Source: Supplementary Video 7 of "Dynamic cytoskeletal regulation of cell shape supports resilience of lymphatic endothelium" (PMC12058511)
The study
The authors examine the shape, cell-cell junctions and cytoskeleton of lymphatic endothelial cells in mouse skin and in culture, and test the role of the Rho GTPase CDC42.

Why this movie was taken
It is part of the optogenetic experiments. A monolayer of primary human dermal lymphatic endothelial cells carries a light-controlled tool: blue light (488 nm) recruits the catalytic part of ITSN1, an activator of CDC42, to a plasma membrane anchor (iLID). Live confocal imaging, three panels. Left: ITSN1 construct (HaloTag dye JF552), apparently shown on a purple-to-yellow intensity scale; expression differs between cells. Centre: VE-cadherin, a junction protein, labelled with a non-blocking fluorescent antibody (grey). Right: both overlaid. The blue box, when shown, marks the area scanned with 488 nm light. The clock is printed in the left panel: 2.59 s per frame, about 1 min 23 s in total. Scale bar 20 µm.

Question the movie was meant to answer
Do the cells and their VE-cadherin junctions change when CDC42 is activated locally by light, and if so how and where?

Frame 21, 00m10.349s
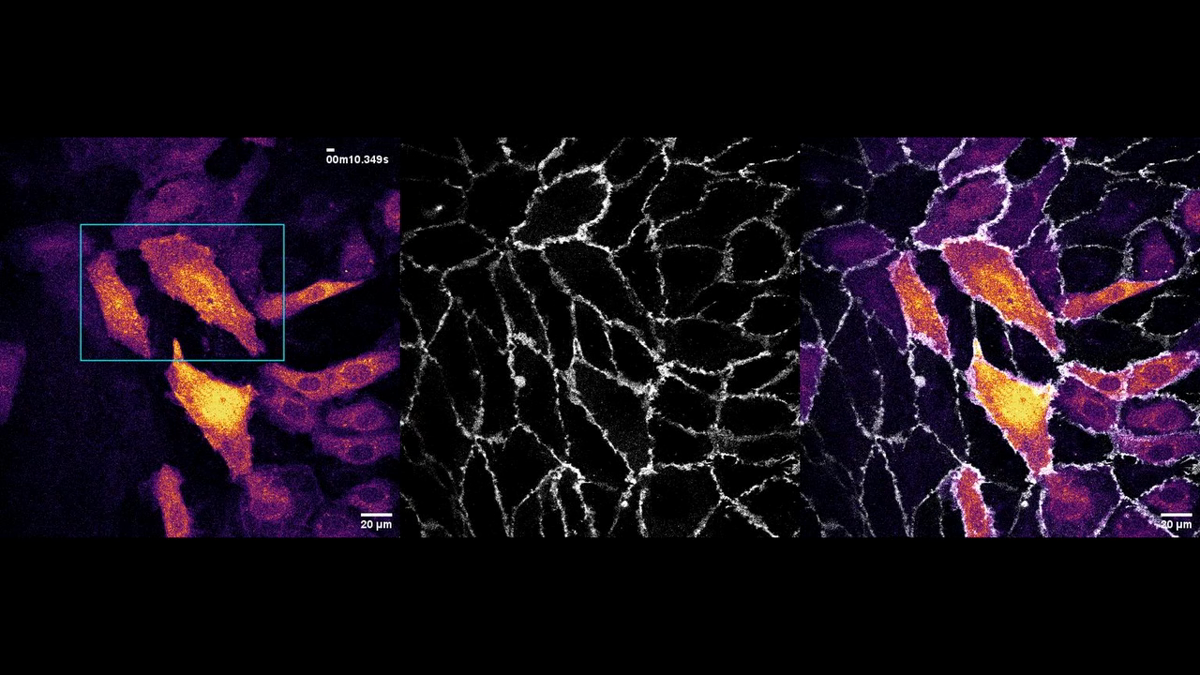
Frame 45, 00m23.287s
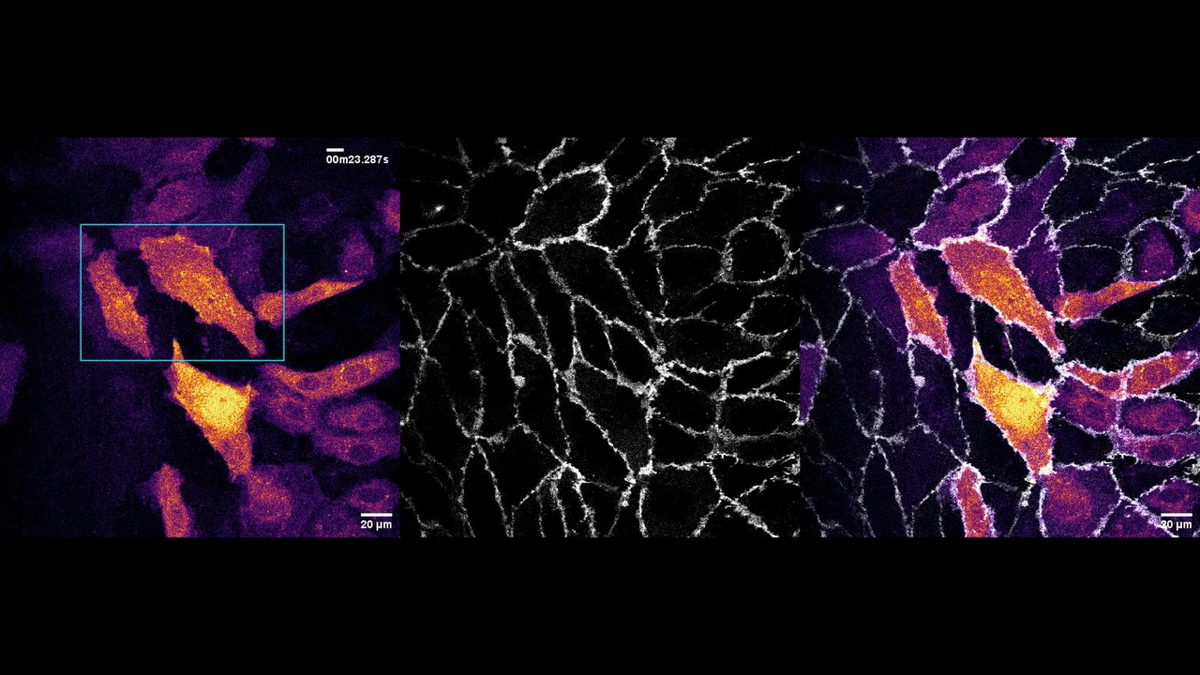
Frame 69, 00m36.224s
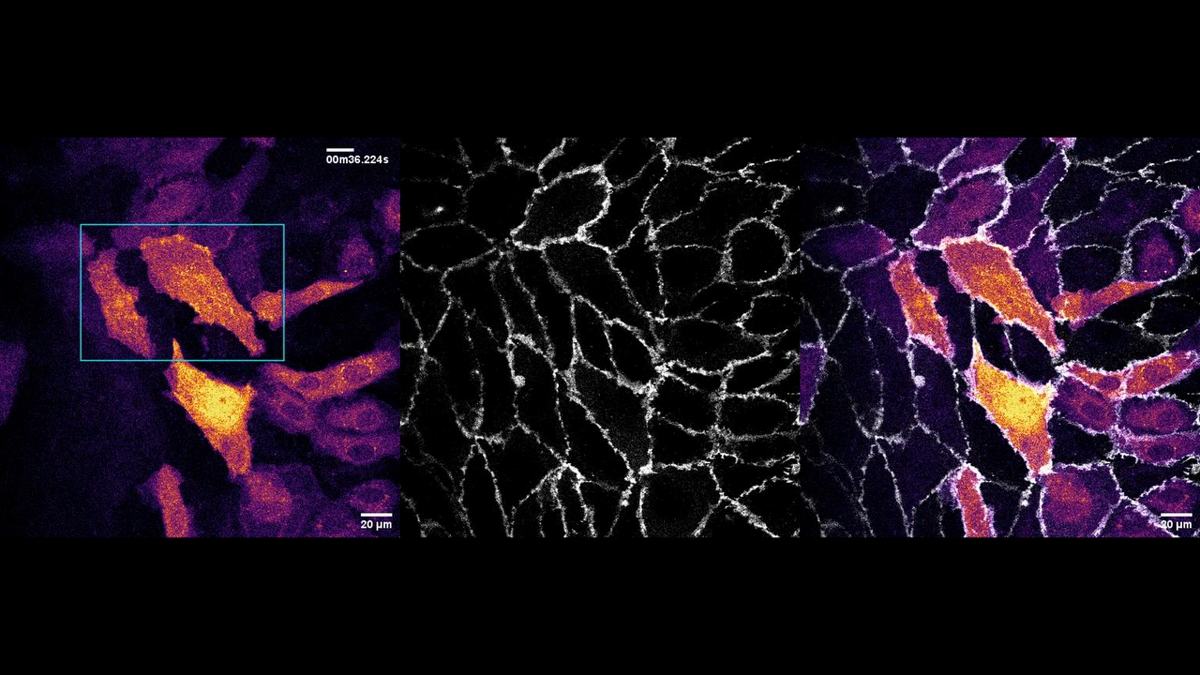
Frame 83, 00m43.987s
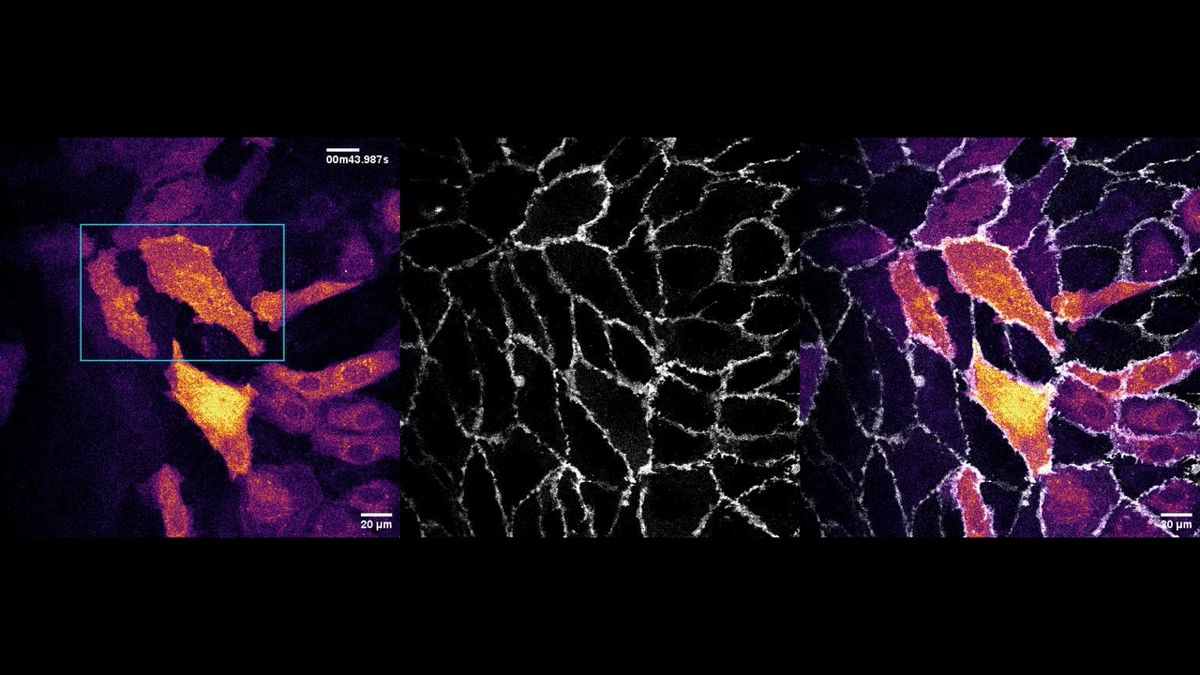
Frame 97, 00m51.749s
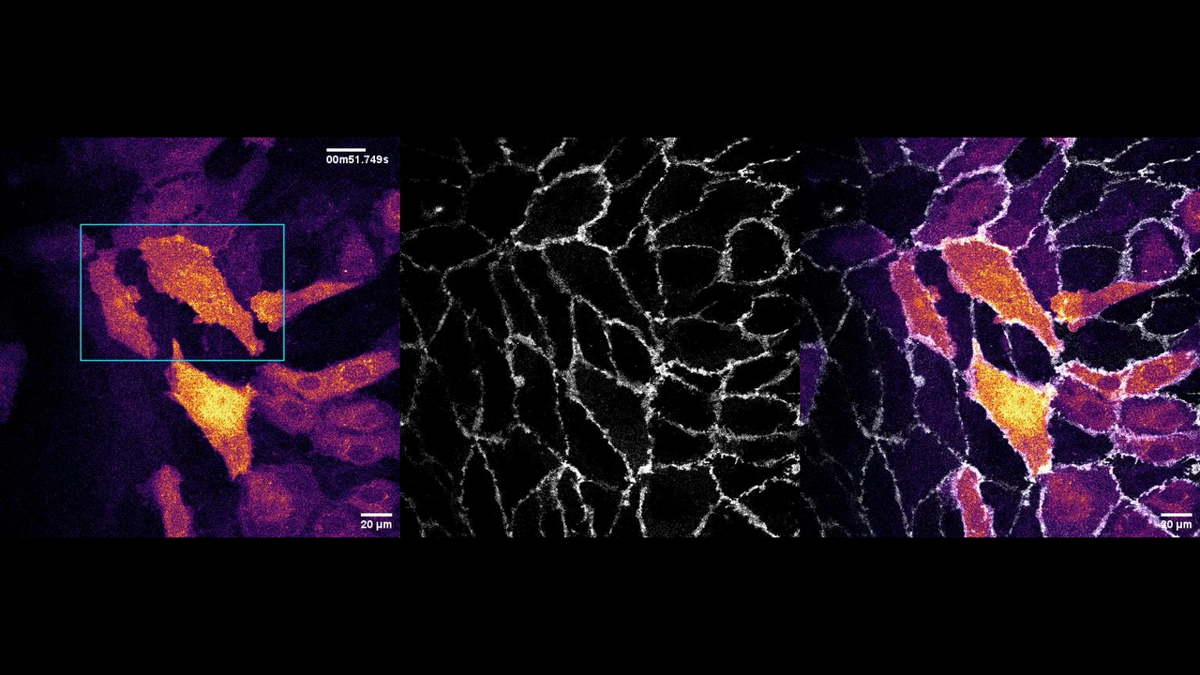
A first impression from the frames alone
Edges overrun the VE-cadherin line while the junction stays behind. Seen: ITSN1-rich lobes reach several micrometres past a continuous, nearly stationary VE-cadherin line, part of which crosses the ITSN1-rich end. Known: cadherin contacts couple to cortical actin, so a moving edge might be expected to drag or remodel them. Inference: CDC42-driven membrane slides over or under neighbours and is mechanically separate from the cadherin contact on this timescale, which could add overlap and seal the sheet without new adhesions. Recruitment revealing pre-existing thin overlap may explain some of the first gain, but not growth after about 25 s.

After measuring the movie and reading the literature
Light-driven cell edges slide past their junctions
When light switches on CDC42 in part of a lymphatic cell sheet, some cell edges reach several micrometres past a junction that stays almost in place, which the authors already report.

What this movie cannot test comes first: it is one optical plane without a neighbour membrane label, CDC42 readout or dead-GEF control. Over- or under-sliding, CDC42 as cause, mechanical separation and sealing are therefore inferences.

What is seen is clear but narrow. In 3 lobes of 2 cells, in one recording, the ITSN1 edge ends beyond a persisting VE-cadherin line. The lower lobe of the elongated cell advances 8.5 µm while its line moves 0.7 µm, and 4.3 µm of that comes after about 25 s. The response is local: 10 of 10 edge normals in the lit end advance more than 2 µm, against 0 of 29 in the unlit part of the same cell and 0 of 73 around a bright unlit cell.

Several measurements limit the claim. Light alone does not make every edge move: only 12% of 78 normals around the large lit cell and 35% of 43 around the narrow lit cell pass 2 µm. Recruitment also brightens thin membrane already present. At a low fixed threshold the lower lobe gains 4.6 µm, the left lobe 2.9 µm and the narrow cell's lobe only 0.6 µm on the measured normal, so real advance is clear in 2 of 3 lobes, both in one cell.

I first read a 1.2 µm shift of the left lobe's line as drag. A field-wide shift map does not support that: an unlit tile shifts as much, and the narrow lobe's line moves away from its lobe. Its VE-cadherin peak also falls, 61 to 39. Diffuse VE-cadherin rises in the outer overlap of 2 of 3 lobes more than in about 99% of unlit blocks, but nearer the line none of 3 stands out. Some channel leakage and still-rising antibody labelling could contribute.

The finding is the authors' own. Text and Video 7 legend say protrusions extend beyond VE-cadherin junctions in the lit area; Video 8 marks the same lobe; Fig. 5k plots 'Overlap extension' and Fig. 5l resistance; Extended Data Fig. 12 draws the model. The nearest independent paper, PMC10393062, reports overlap-dependent, VE-cadherin-independent barrier gain with the same tool family, with overlap growing in 2 min without clear VE-cadherin change for TIAM1. Diffuse VE-cadherin ahead of a persisting junction is known from zebrafish.

Video 8 is a crop of this recording, so independent repetition is untested. The result is real, local and already reported; the correction about pre-existing overlap is useful but small.

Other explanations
1. Recruitment reveals pre-existing thin overlap. FOR: narrow lobe, 0.6 µm at the low threshold; left lobe already overhung the line before light. AGAINST: lower lobe moves 4.6 µm even at that threshold. About 0.85 for most of the narrow lobe's gain on the measured normal; 0.05 as the whole account.
2. Drift, focus or display scaling. FOR: patch shifts up to 1.7 µm. AGAINST: the lower-lobe edge moves 8.5 µm; unlit edges flat, 0 of 102 normals in the unlit half and the bright unlit cell. Under 0.03.
3. A new front contact is forming that is still weakly labelled (double junction). FOR: diffuse VE-cadherin rise in 2 of 3 lobes at 3-8 µm; known in zebrafish. AGAINST: no rise above unlit flanks at 1.5-3 µm in 3 of 3 lobes; no distal line seen; brighter ITSN1 pixels also read a few grey levels higher; free antibody was added only 2 min before imaging, so labelling may still rise. About 0.2, as an addition.
4. Light effect without GEF activity. No dead-GEF control found; iLID alone reported negative, data not shown. About 0.05.

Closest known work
PMC12058511 (source, opened): same observation, same lobe.
PMC10393062 (nearest independent paper, opened, long passages): same tool family in blood outgrowth endothelial cells; 'cell-cell overlap-dependent, VE-cadherin-independent' barrier gain; within 2 min OptoTIAM cells overlap more with no clear VE-cadherin change; about 20% more overlap in OptoTIAM mosaics; ITSN1 cells also overlap. Differs: blood endothelium, detailed overlap evidence for TIAM1.
PMC6119192 (opened, passages): zebrafish junction-based lamellipodia with diffuse VE-cadherin, a persisting proximal and a new distal junction. Differs: in vivo, spontaneous, minutes-long cycle.
PMC5738342 (opened, passages): JAIL overlap neighbours and form VE-cadherin plaques. Differs: spontaneous or VEGF-driven.
PMC7815704 (not opened; listing only): JAIL review.
Left as new: only per-lobe timing and the split between recruitment and advance.

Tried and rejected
My earlier reading that the left lobe drags its junction line (1.2 µm) is withdrawn: the shift map shows similar leftward shifts in an unlit tile, and the narrow-lobe line moves away from its lobe. The first left-lobe kymograph ran into the neighbouring bright cell and was redrawn. At y=160 the left 20% edge is unreliable because of the neighbour's own ITSN1. Two noisy unlit control lines were replaced by contour normals. Fixed-threshold area gain was rejected because background index rises. The 'elong soma' box in a check missed the cell body.

